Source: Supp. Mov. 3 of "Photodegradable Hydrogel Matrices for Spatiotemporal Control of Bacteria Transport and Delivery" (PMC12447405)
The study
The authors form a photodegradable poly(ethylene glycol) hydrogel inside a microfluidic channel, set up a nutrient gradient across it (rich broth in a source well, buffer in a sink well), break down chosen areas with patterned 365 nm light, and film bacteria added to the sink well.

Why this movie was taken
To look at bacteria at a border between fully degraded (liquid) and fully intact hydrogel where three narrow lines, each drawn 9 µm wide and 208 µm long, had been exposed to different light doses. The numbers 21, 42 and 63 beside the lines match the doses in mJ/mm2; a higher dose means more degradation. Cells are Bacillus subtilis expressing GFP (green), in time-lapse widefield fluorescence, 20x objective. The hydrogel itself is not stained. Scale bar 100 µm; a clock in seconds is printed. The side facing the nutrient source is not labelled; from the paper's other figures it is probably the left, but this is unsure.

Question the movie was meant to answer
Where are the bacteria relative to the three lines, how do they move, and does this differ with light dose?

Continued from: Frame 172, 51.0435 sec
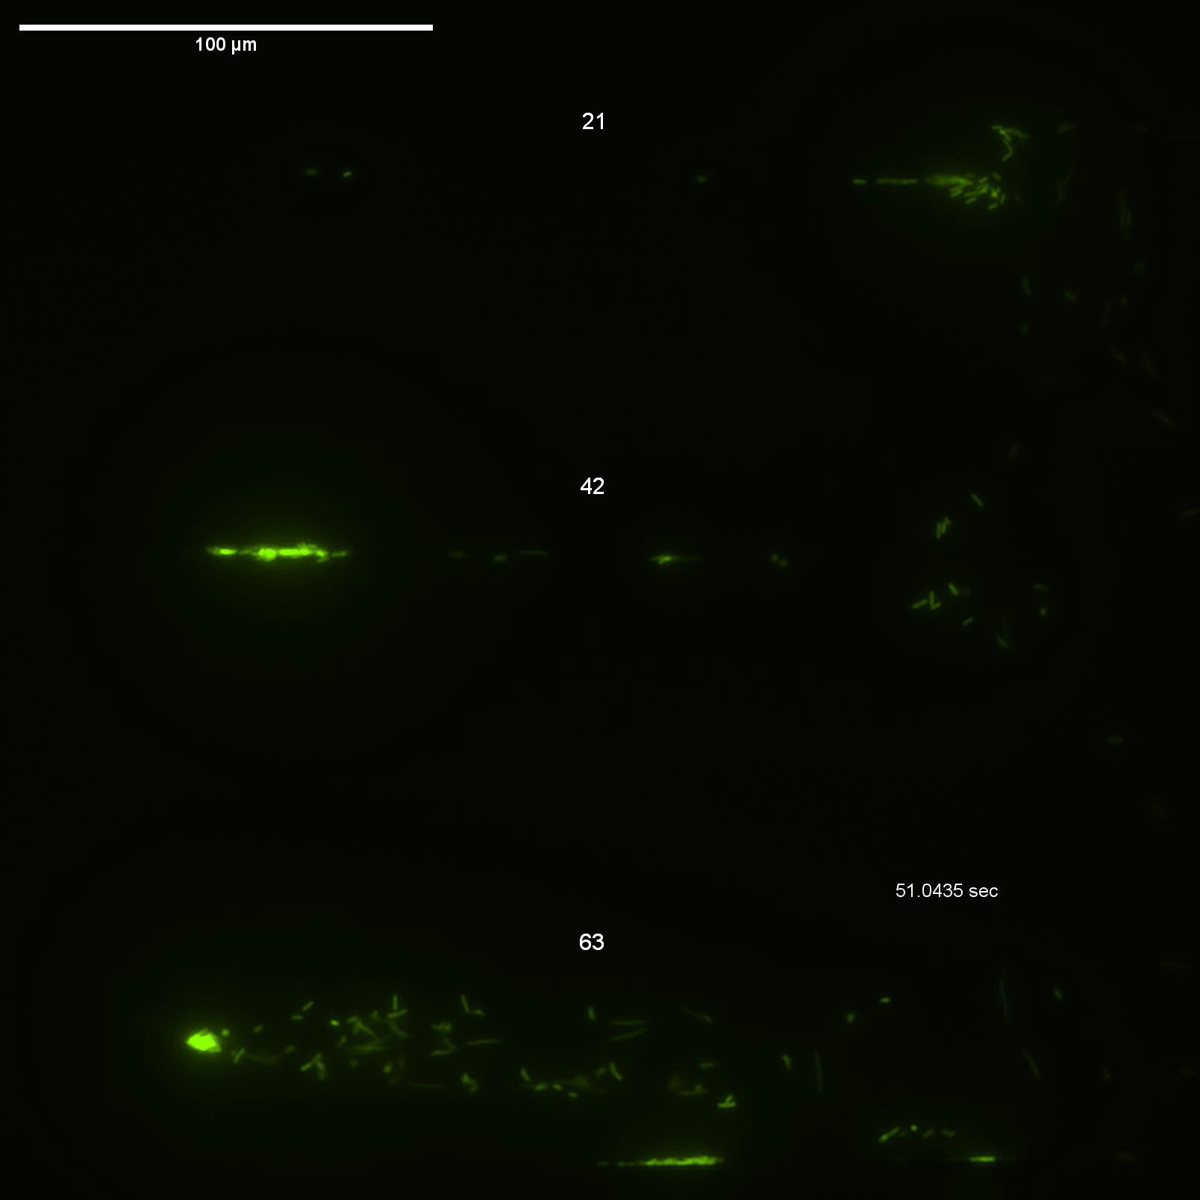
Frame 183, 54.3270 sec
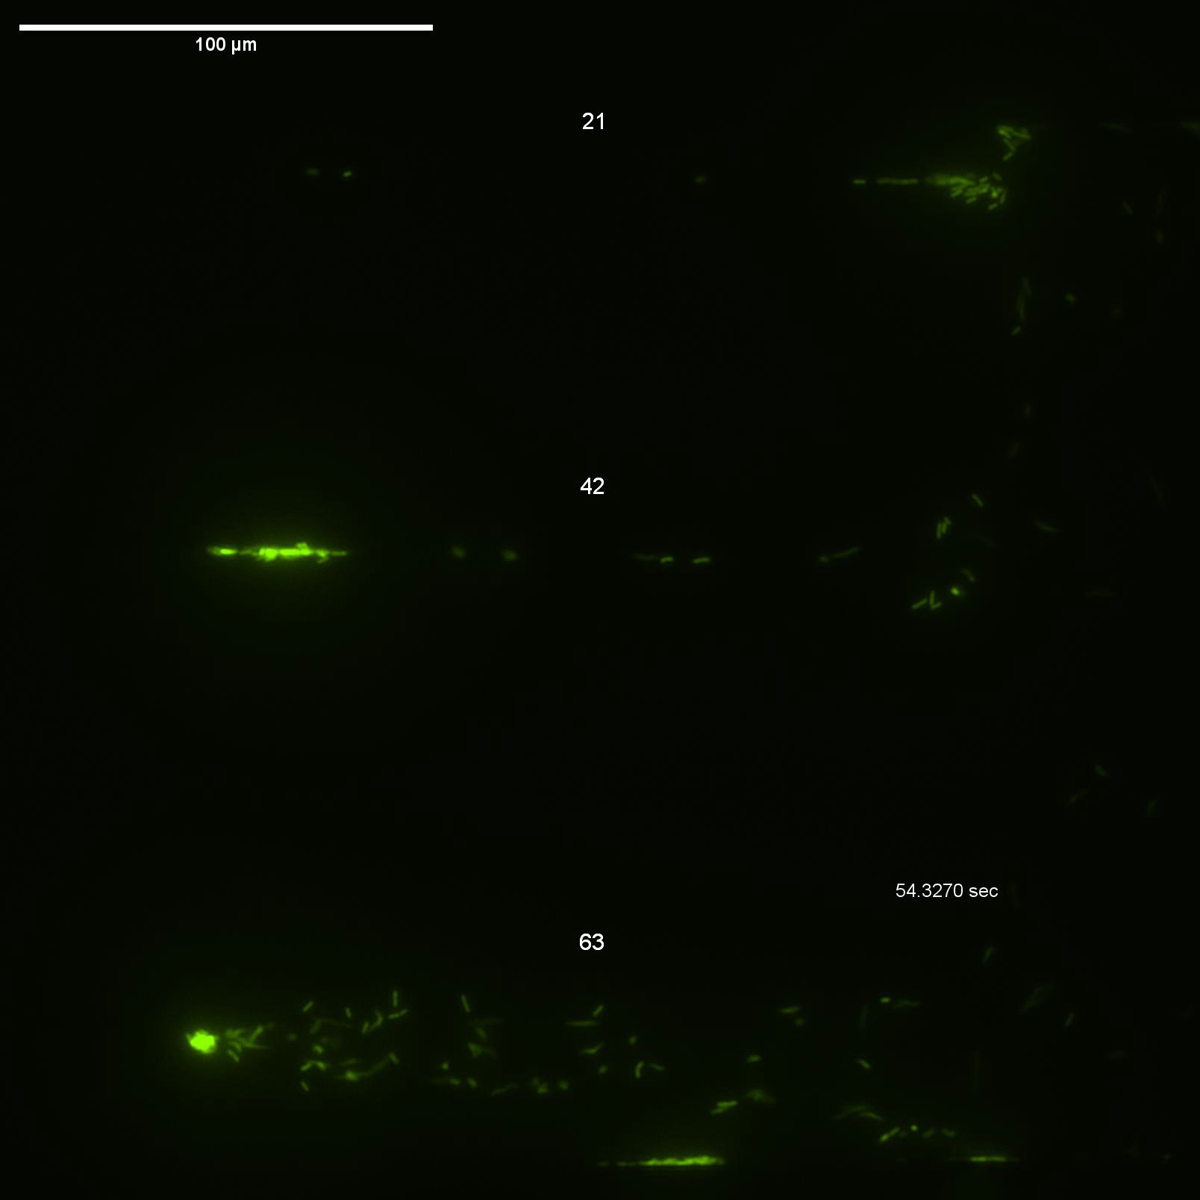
At 63, held cells again detain free swimmers for only a second or two. Swimmers streak past, then bunch below one of the upper-flank captives at about 52.2-52.5 s. By 53.1 s the bunch breaks up, leaving the captive in place. Some rods gather behind the tip cluster, whose core stays compact, while others spread out toward the mouth. This dispersal in both directions fits continual exchange better than a steady march inward. At least four upper-flank rods keep their places; the outermost goes from nearly a point to a tilted rod, as expected if one end is gripped.

At 42, fast swimmers reach the inner group and leave it within the same 3 s. Two arrive at its outer end, at about 52.8 and 54.3 s, while one pulls out at about 51.3 s and stalls some 30 µm away. The group's edge does not advance. A rod enters from the mouth and swims inward about 18 µm in 1.2 s. Ahead of it, the cell that had met the held mid-track rod moves about 10 µm past it toward the mouth and waits.

At 21, the swimmers outside thin out, but the inner file and deep cells stay held.

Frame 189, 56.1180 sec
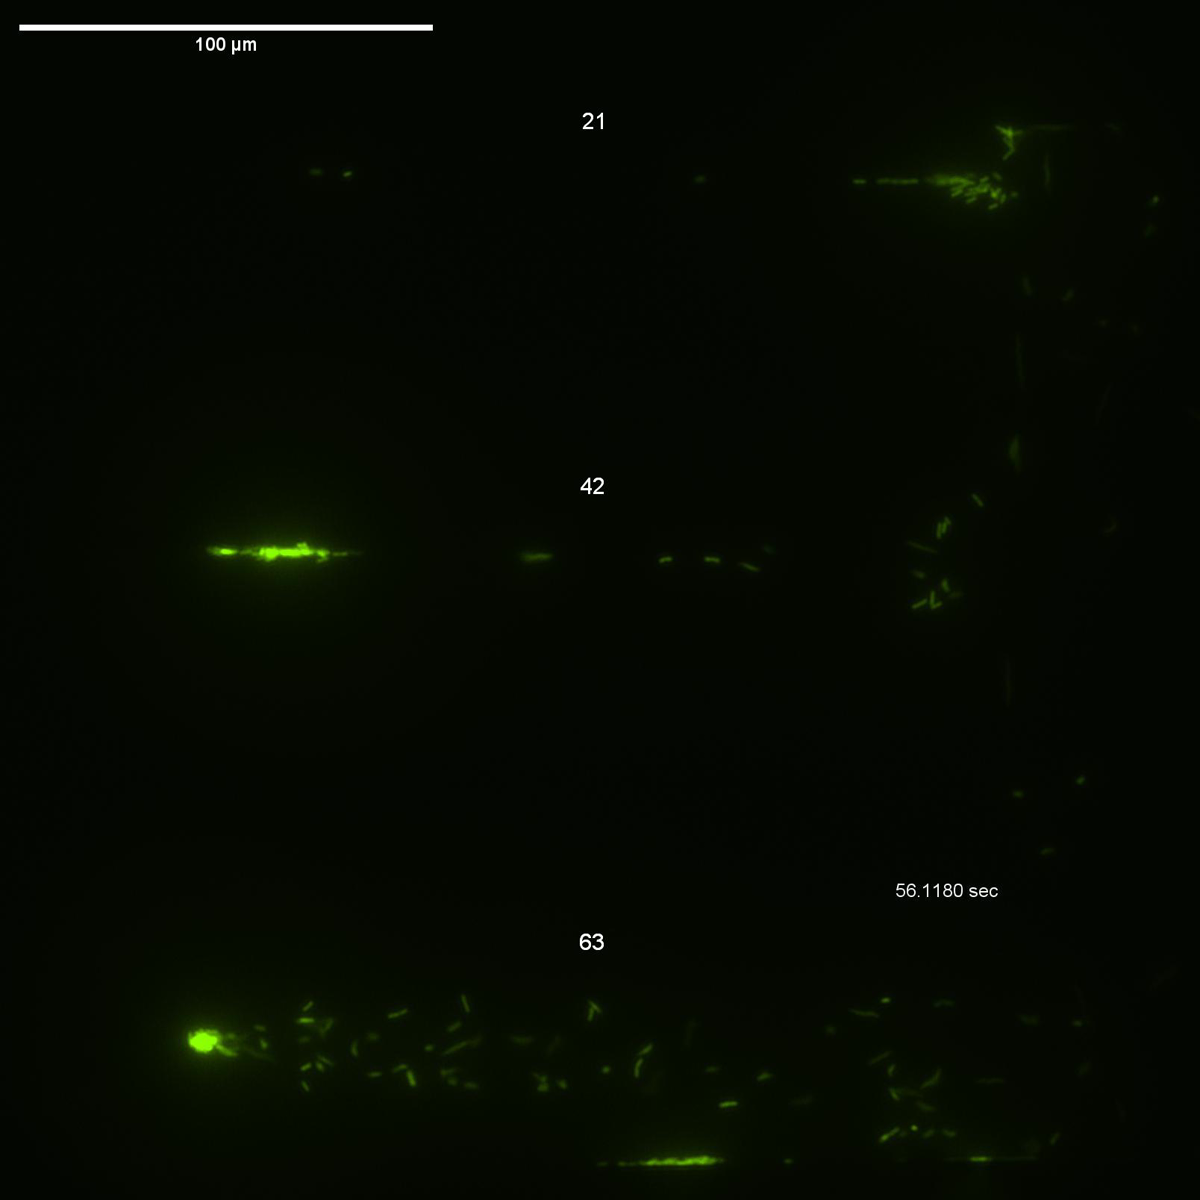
At 42, another inward swimmer gets through to the inner group. Two faint cells that lie together behind it part: one swims inward about 28 µm in 1.8 s and reaches the group's outer end, whose edge shifts by less than 1 µm, while the other moves about 12 µm toward the mouth and meets the next cell. Snags therefore delay arrivals without stopping all of them. Farther out, a faint cell leaves the held mid-track rod, moves inward about 28 µm and meets those two; they stall together. The held rod stays, while what looks like a pair from near the mouth moves in about 20 µm. This again looks like travel from one stop to the next.

At 63, rods close in on the tip, whose bright core grows, and the mid-zone bunches loosen, while more rods collect near the mouth, so the population spreads both ways. Several upper-flank captives hold, and one gains a visitor.

At 21, long streaks show fast swimmers running along the gel border, probably guided by its wall, yet the inner file and deep cells stay held.

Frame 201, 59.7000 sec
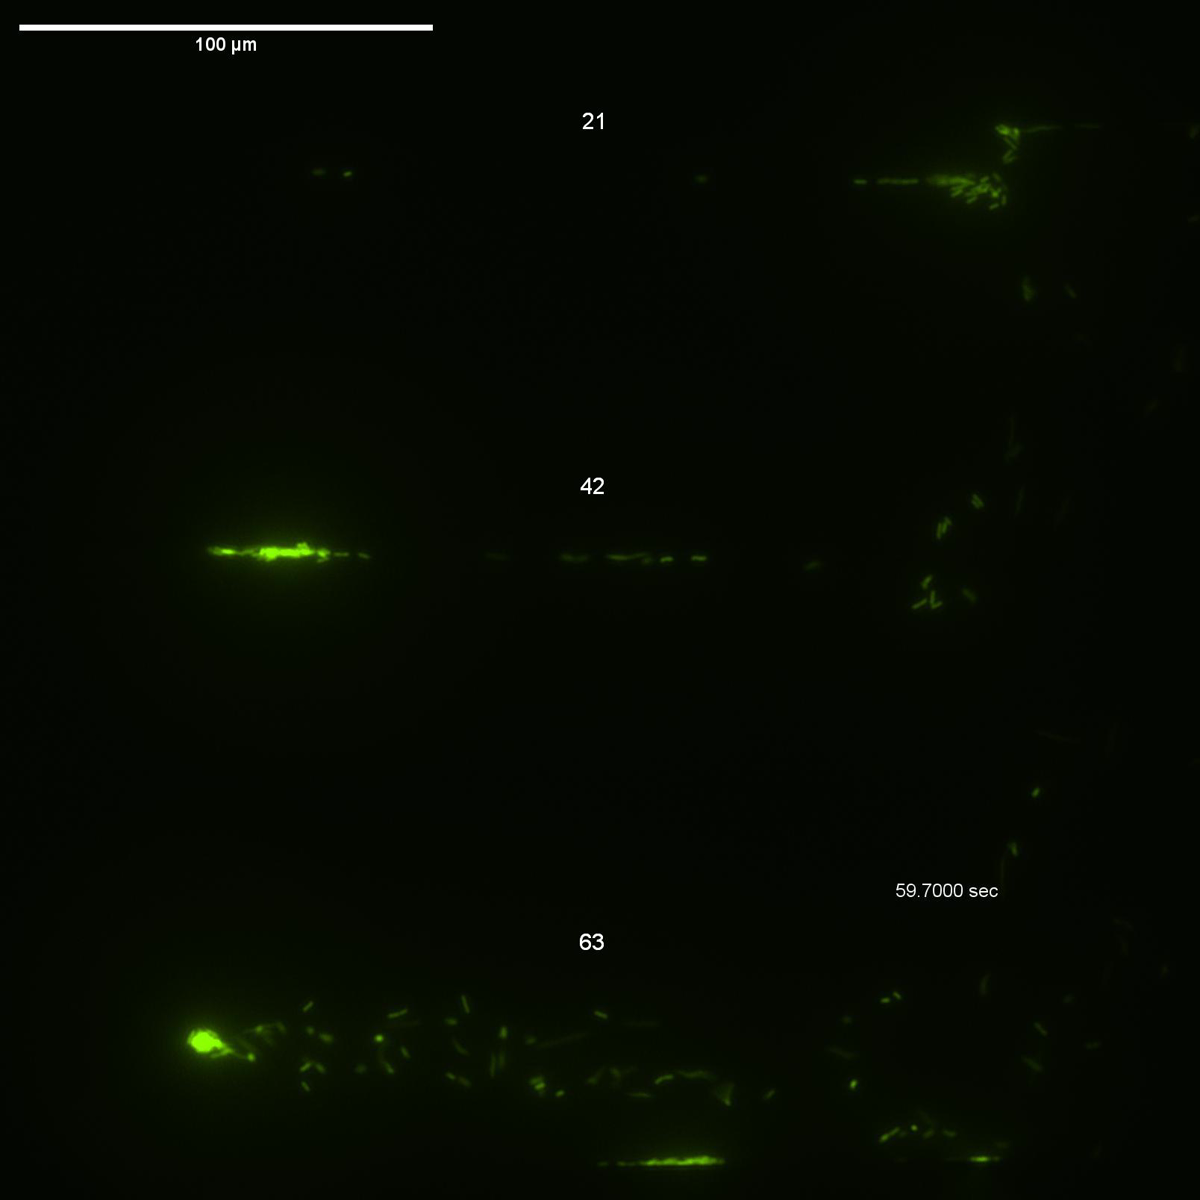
At 42, travel between stops brings another cell up to the inner group. One of the stalled rods ahead of it leaves within 0.6 s, swims about 40 µm inward at roughly 13 µm/s and settles just behind the group's outer end by about 59 s, without yet merging into it, while the cells it left stay close to the meeting point. Arrivals from the mouth refill the middle. One moves inward at about 18 µm/s and joins cells near the held mid-track rod by 58.5 s; others collect inward of that rod, forming a loose file. A faint cell ahead of this file is already moving inward. Snags therefore probably break up the inward flow, although some swimmers pass them without stopping.

At 63, streaked swimmers briefly converge on the tip around 58.5 s, then disperse, and the tip cluster's bright core is now as large as at any time so far. Visitors leave the upper-flank captives, whose persistence again shows local grip; the outermost shortens to a point and then lengthens, probably tilting.

At 21, the inner file stays held, and the deepest cell creeps 1-2 µm toward the mouth.

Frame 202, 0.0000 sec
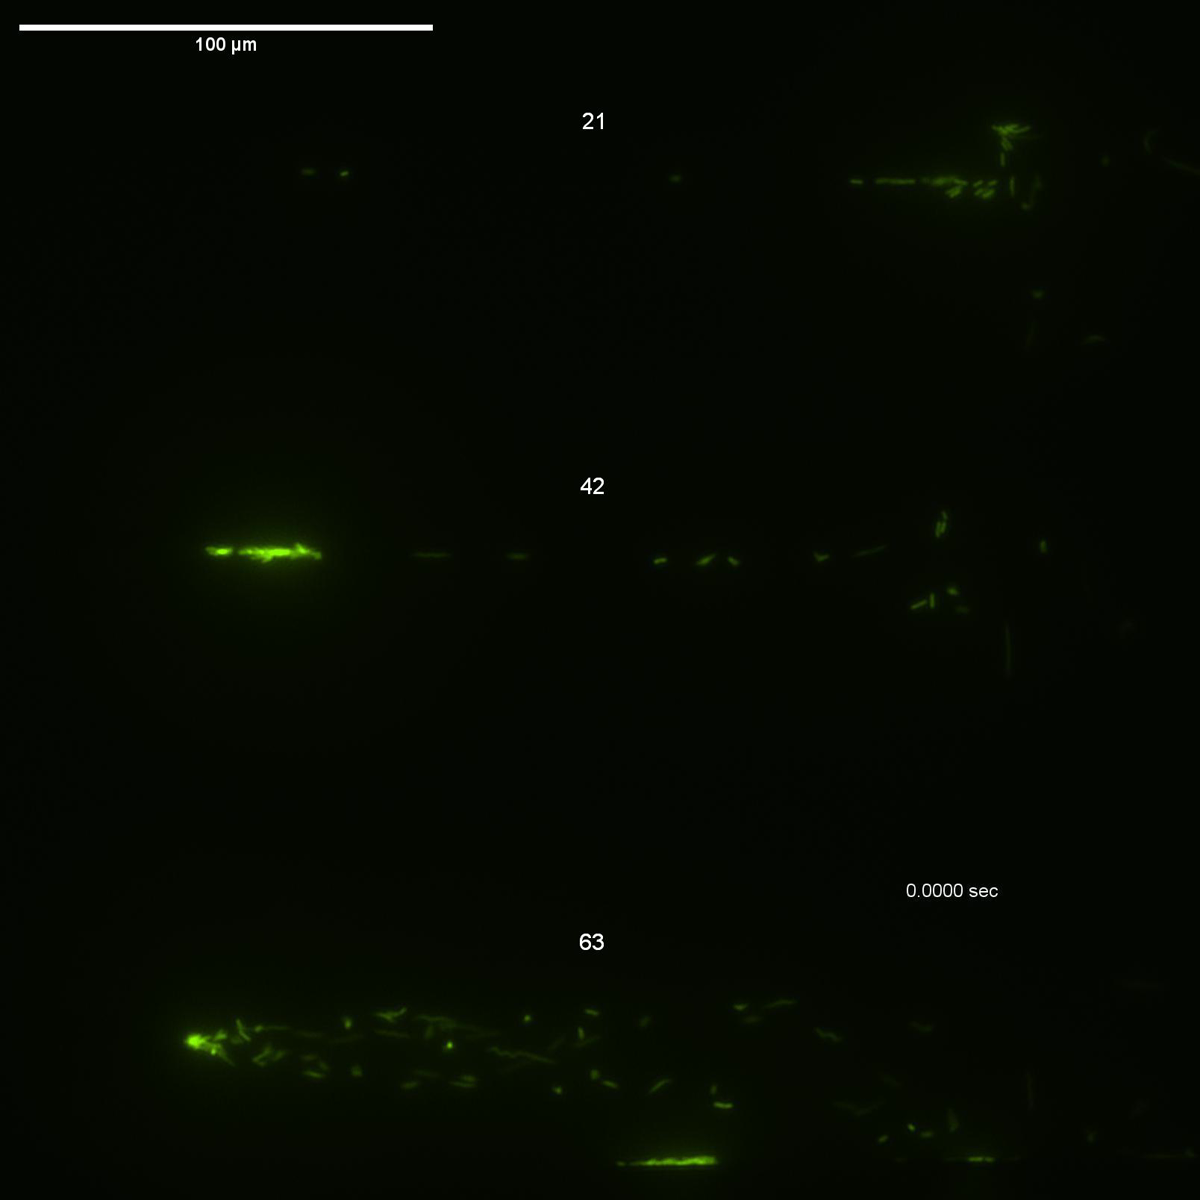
The clock has reset to zero, so the changes across this cut are not a response by the bacteria. The frame reproduces the opening cell for cell, so it is that image replayed: the faint cell in 21, for example, is back about 6 µm farther inward.

Comparing it with the last frame shows the minute's net effect. At 42, the packed inner group's outer end finishes about 6 µm closer to the mouth, with one more rod just behind it, so arrivals outnumbered departures despite the two-way traffic. At 63, the tip cluster finishes rounder and brighter. Although it fluctuated within seconds, its bright core averaged about 11 µm² in the first 10 s and 25 µm² in the last 10 s, so swimmers accumulated there. At 21, the wedge of rods at the mouth finishes clearly fuller, by roughly half in total GFP signal, while the file's inner end differs by about 1 µm and the deepest cell by 2-3 µm; "held" should mean tightly confined, with slight creep. One minute is too short for growth to explain these gains.

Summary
Light sets how strongly the PEG network resists *B. subtilis*, and so probably decides whether a cell inside is gripped, confined to a lane or free to swim. All three lines held cells at 0 s, so the movie shows traffic after entry rather than first invasion. At 21, cells inside stayed nearly still, apart from one faint cell that shifted about 6 µm outward near 6 s, while swimmers gathered in a wedge at the mouth, mainly after 30 s. At 42, cells moved both ways in bursts of up to about 30 µm/s, passed or stalled beside gripped cells, and left or joined the packed inner group. Repeated arrivals outweighed departures, but its outer end advanced only about 6 µm over the minute. At 63, swimmers reversed, turned and crossed a broad zone, crowding the inner end near 20, 27, 38 and 47 s and spreading out between, while some flank cells remained held. The tip cluster fluctuated, yet its bright core more than doubled, from about 11 to 25 µm². The closing 0 s frame is the opening image replayed, not a biological reset.

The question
The movie answers this partly. Position and motion clearly differ between lines. At 21, most cells lie within 40 µm of the mouth and those inside scarcely move. At 42, cells run along one axis, with a dense group 165-190 µm in. At 63, many cells swim in varied directions across about 20 µm and cluster at the tip. The frames at 0, 20.3, 36.1 and 47.5 s show this contrast; 11-12 s and 52-60 s show fast travel at 42. With one line per dose, no intact-line control and no view of entry, the movie supports a dose effect but cannot establish it. It shows accumulation by arrival, but cannot separate chemotaxis from trapping, or tell how much of the initial crowding was growth.

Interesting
First, two cells sit about 160-165 µm deep at 21, almost motionless, the deeper one creeping 2-3 µm outward, mostly in the last seconds. They may have squeezed in slowly, or entered before the gel reswelled or tightened. Their position is certain, their route unknown. Filming from the first exposure, with a viability dye, would test this.

Second, the upper flank at 63 catches and sometimes frees swimmers. One rod lodged at about 8.4 s and stayed to the end, one lodged end-on at about 37 s and also stayed, and one caught near 27 s came free after about 19 s. Other swimmers gathered briefly around held rods. One pole is probably wedged in network, though adhesion is possible; I am fairly confident of capture, less of its cause. Flagella labelling, adhesion mutants and beads in the gel would separate these.

Third, the jammed file below 63 lies on a hidden swimmable lane. Cells repeatedly leave its outer end, go up to about 37 µm and return. One swam about 62 µm from the short bright group nearer the mouth to the file in 1.8 s, near 26 s, and another slipped out beyond the file's inner end by 44 s. I am confident the lane exists, not of its origin: a crack, stray light or an unlabelled exposure could make it. Labelling the gel, or perfusing beads too large for intact mesh, would tell.

